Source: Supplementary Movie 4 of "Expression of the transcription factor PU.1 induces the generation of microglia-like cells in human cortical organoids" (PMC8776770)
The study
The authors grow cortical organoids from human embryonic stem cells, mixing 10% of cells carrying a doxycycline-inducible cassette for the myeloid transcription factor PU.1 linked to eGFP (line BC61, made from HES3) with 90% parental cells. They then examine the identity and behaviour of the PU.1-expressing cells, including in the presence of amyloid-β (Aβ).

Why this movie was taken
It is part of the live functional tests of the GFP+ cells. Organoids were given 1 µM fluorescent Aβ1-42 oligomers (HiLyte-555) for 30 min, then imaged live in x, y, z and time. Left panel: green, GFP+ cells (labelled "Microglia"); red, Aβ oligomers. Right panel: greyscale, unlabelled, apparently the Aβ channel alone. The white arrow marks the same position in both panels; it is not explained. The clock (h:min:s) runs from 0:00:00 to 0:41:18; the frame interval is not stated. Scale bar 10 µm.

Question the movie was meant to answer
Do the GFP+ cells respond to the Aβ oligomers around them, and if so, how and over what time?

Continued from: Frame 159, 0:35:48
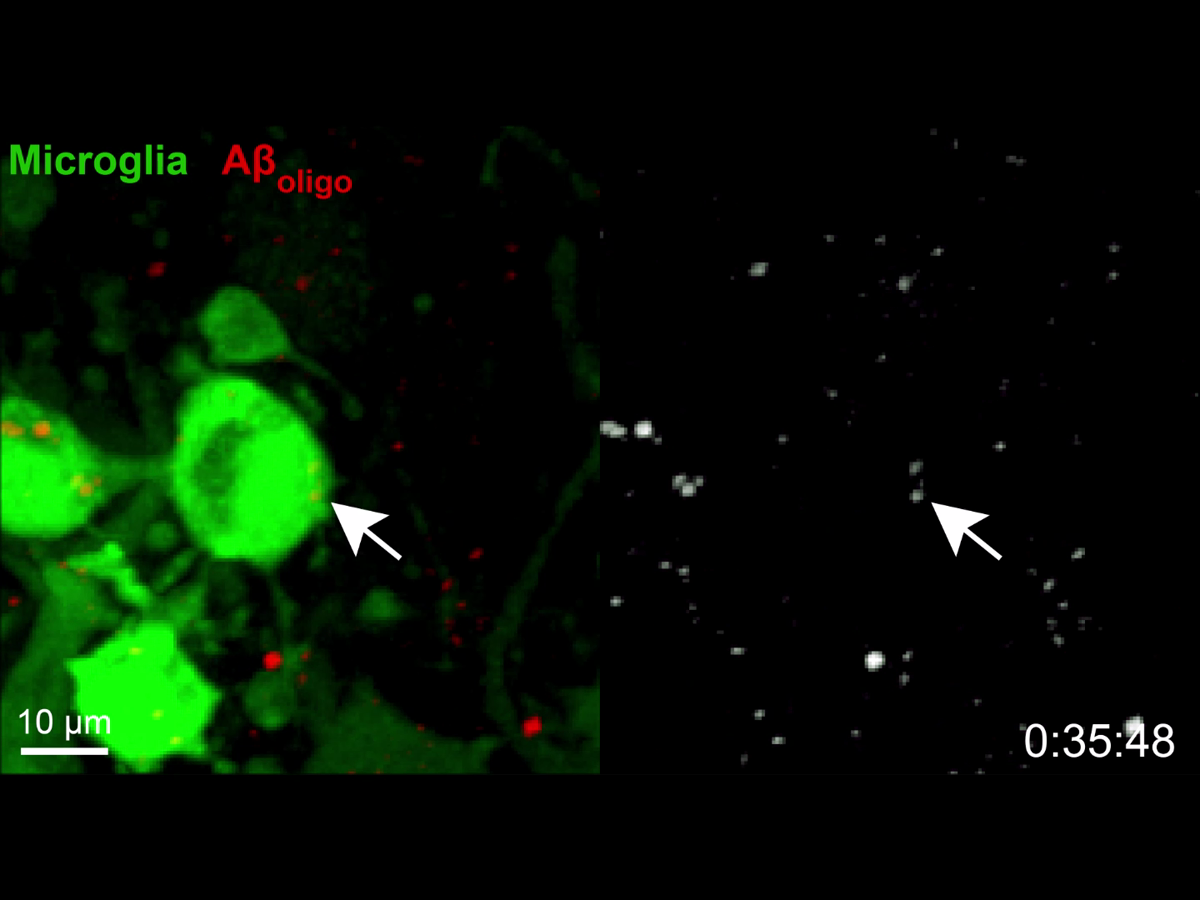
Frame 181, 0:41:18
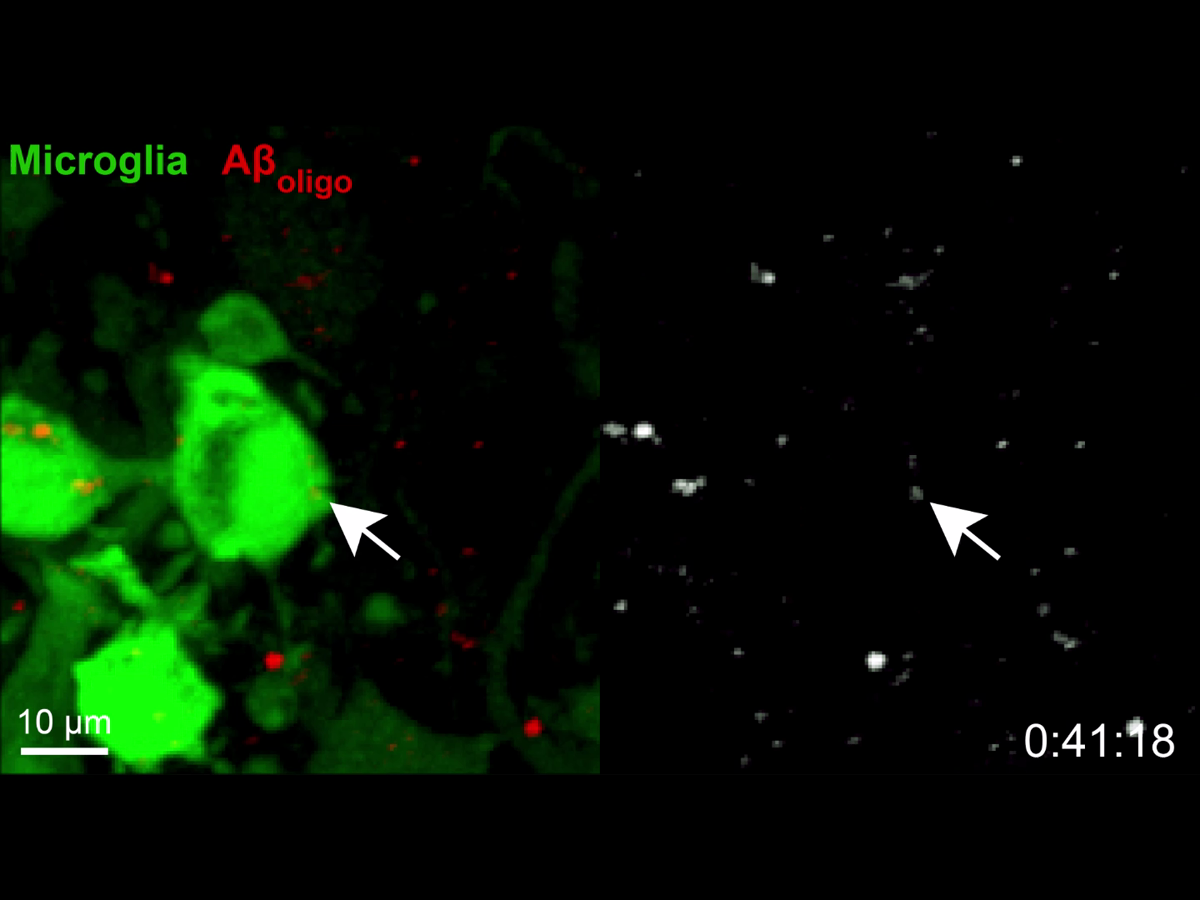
The central cell remodels its upper pole while its captured Aβ stays at its flank. The lobe beside the pole broadens to about 5 µm by 0:38:33 and persists, and the pole's edge moves outward by 1 to 1.5 µm. At the same time a GFP-poor space about 2 µm wide becomes distinct under the pole by 0:38:33 and lengthens to about 5 µm by 0:41:18. Actin-driven ruffling that encloses fluid, as in macropinocytosis, could explain both. The space also lies where the cell's older Aβ cluster faded, so a swelling endosome or lysosome is another possibility, and a fold coming into focus a third. No clear Aβ fills it. GFP-dark vacuoles and broad protrusions also occur in the study's companion movie of these cells' ordinary motility, so neither need be a response to Aβ.

The two delivered spots together lose about half their signal: the upper fades almost to nothing and shifts about 1 µm toward the pole, while the lower dims mainly in the last frame. The large free punctum and most of the left cell's clusters stay bright, arguing against general bleaching. Movement out of focus, dispersal or early breakdown remain possible, and no lysosomal marker tells them apart.

Over 41 minutes, one GFP+ cell captured nearby Aβ, held it, then drew it to its soma within minutes. That is phagocyte-like behaviour, consistent with microglial function, but completed engulfment, degradation and cell identity need other evidence.

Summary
PU.1 drives a myeloid programme in the GFP+ cells, which are tested here with Aβ oligomers. In microglia generally, receptors bind Aβ, actin-rich processes draw it in, and lysosomes receive it. At 0:00:00 several Aβ puncta already overlap the cells, while the arrowed one lies about 8 µm from the central cell, close to a GFP+ tip and a fainter knob. A curved process and a faint sheet already lead from the soma toward them. Punctum, knob and tip come together between 0:11:01 and 0:13:46. The tip then holds the Aβ, without clear progress, until 0:24:47. By 0:30:17 tip and cargo have reached the cell margin at about 1.7 µm/min, probably through actomyosin retraction of the process. The cargo, now two spots, keeps its signal until 0:35:48 and loses about half by 0:41:18. An older Aβ cluster at the same cell's upper pole fades to almost nothing by 0:30:17; a lobe then grows beside that pole from 0:35:48, and a GFP-poor space opens where the cluster had been. The left cell keeps most of its Aβ, and all three main cell bodies stay in place, so the response works through processes rather than migration.

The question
Partly answered. One GFP+ cell clearly responds: its probable process captures Aβ by 0:13:46, holds it for about 11 minutes, and brings it to the soma between 0:24:47 and 0:30:17. The joint movement of GFP rim and Aβ, against nearly stationary neighbours, is the strongest evidence. From 0:30:17 to 0:41:18 the Aβ remains within the cell outline, which favours uptake, but surface-bound cargo could look the same. Degradation is not shown, because dimming could reflect focus. This is one followed event, without a control cell type or inert cargo, and the companion movie of ordinary motility shows such cells remodelling constantly. It therefore supports phagocyte-like behaviour without establishing microglial identity, Aβ specificity or how common the response is. In the study's companion stacks of Aβ-treated organoids, the PU.1 organoid shows the phagocytic marker CD68 partly overlapping Aβ, while the control shows almost none; that fits, but it is not the same cell.

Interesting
1. The process holds its cargo for about 11 minutes, then delivers it within about 5.5. Macrophages likewise hold bacteria on filopodia without moving them, until a lamellipodium arrives and takes them in at about 1.6 µm/min [PMC3791455]. A similar hand-over from strand to sheet is possible here, since a faint sheet lies beside the strand. I am confident of the delay, but not its cause. Faster imaging with an F-actin reporter, plus myosin II, Arp2/3 or Syk inhibition, would test this.

2. The large punctum by the ring-like expansion is not hauled in over 41 minutes, although a smaller one is. Size, anchorage or lack of true contact could explain this. The observation is firm, selectivity uncertain. Beads and Aβ aggregates of graded size, imaged in full z-stacks with a membrane label, would help.

3. The central cell loses most of the Aβ at its upper pole over about 20 to 30 minutes, while the large free punctum loses only about a fifth and a left-cell spot grows about fourfold between 0:02:45 and 0:13:46, then holds. A GFP-poor space later opens at the faded site. Lysosomal breakdown and vacuole swelling would fit, as would macropinocytosis for the space; slow focal drift is a serious alternative. LysoTracker, fluid-phase dextran and a pH-sensitive Aβ, which lights up only in acidic compartments [PMC8372545], with and without bafilomycin, could separate these.

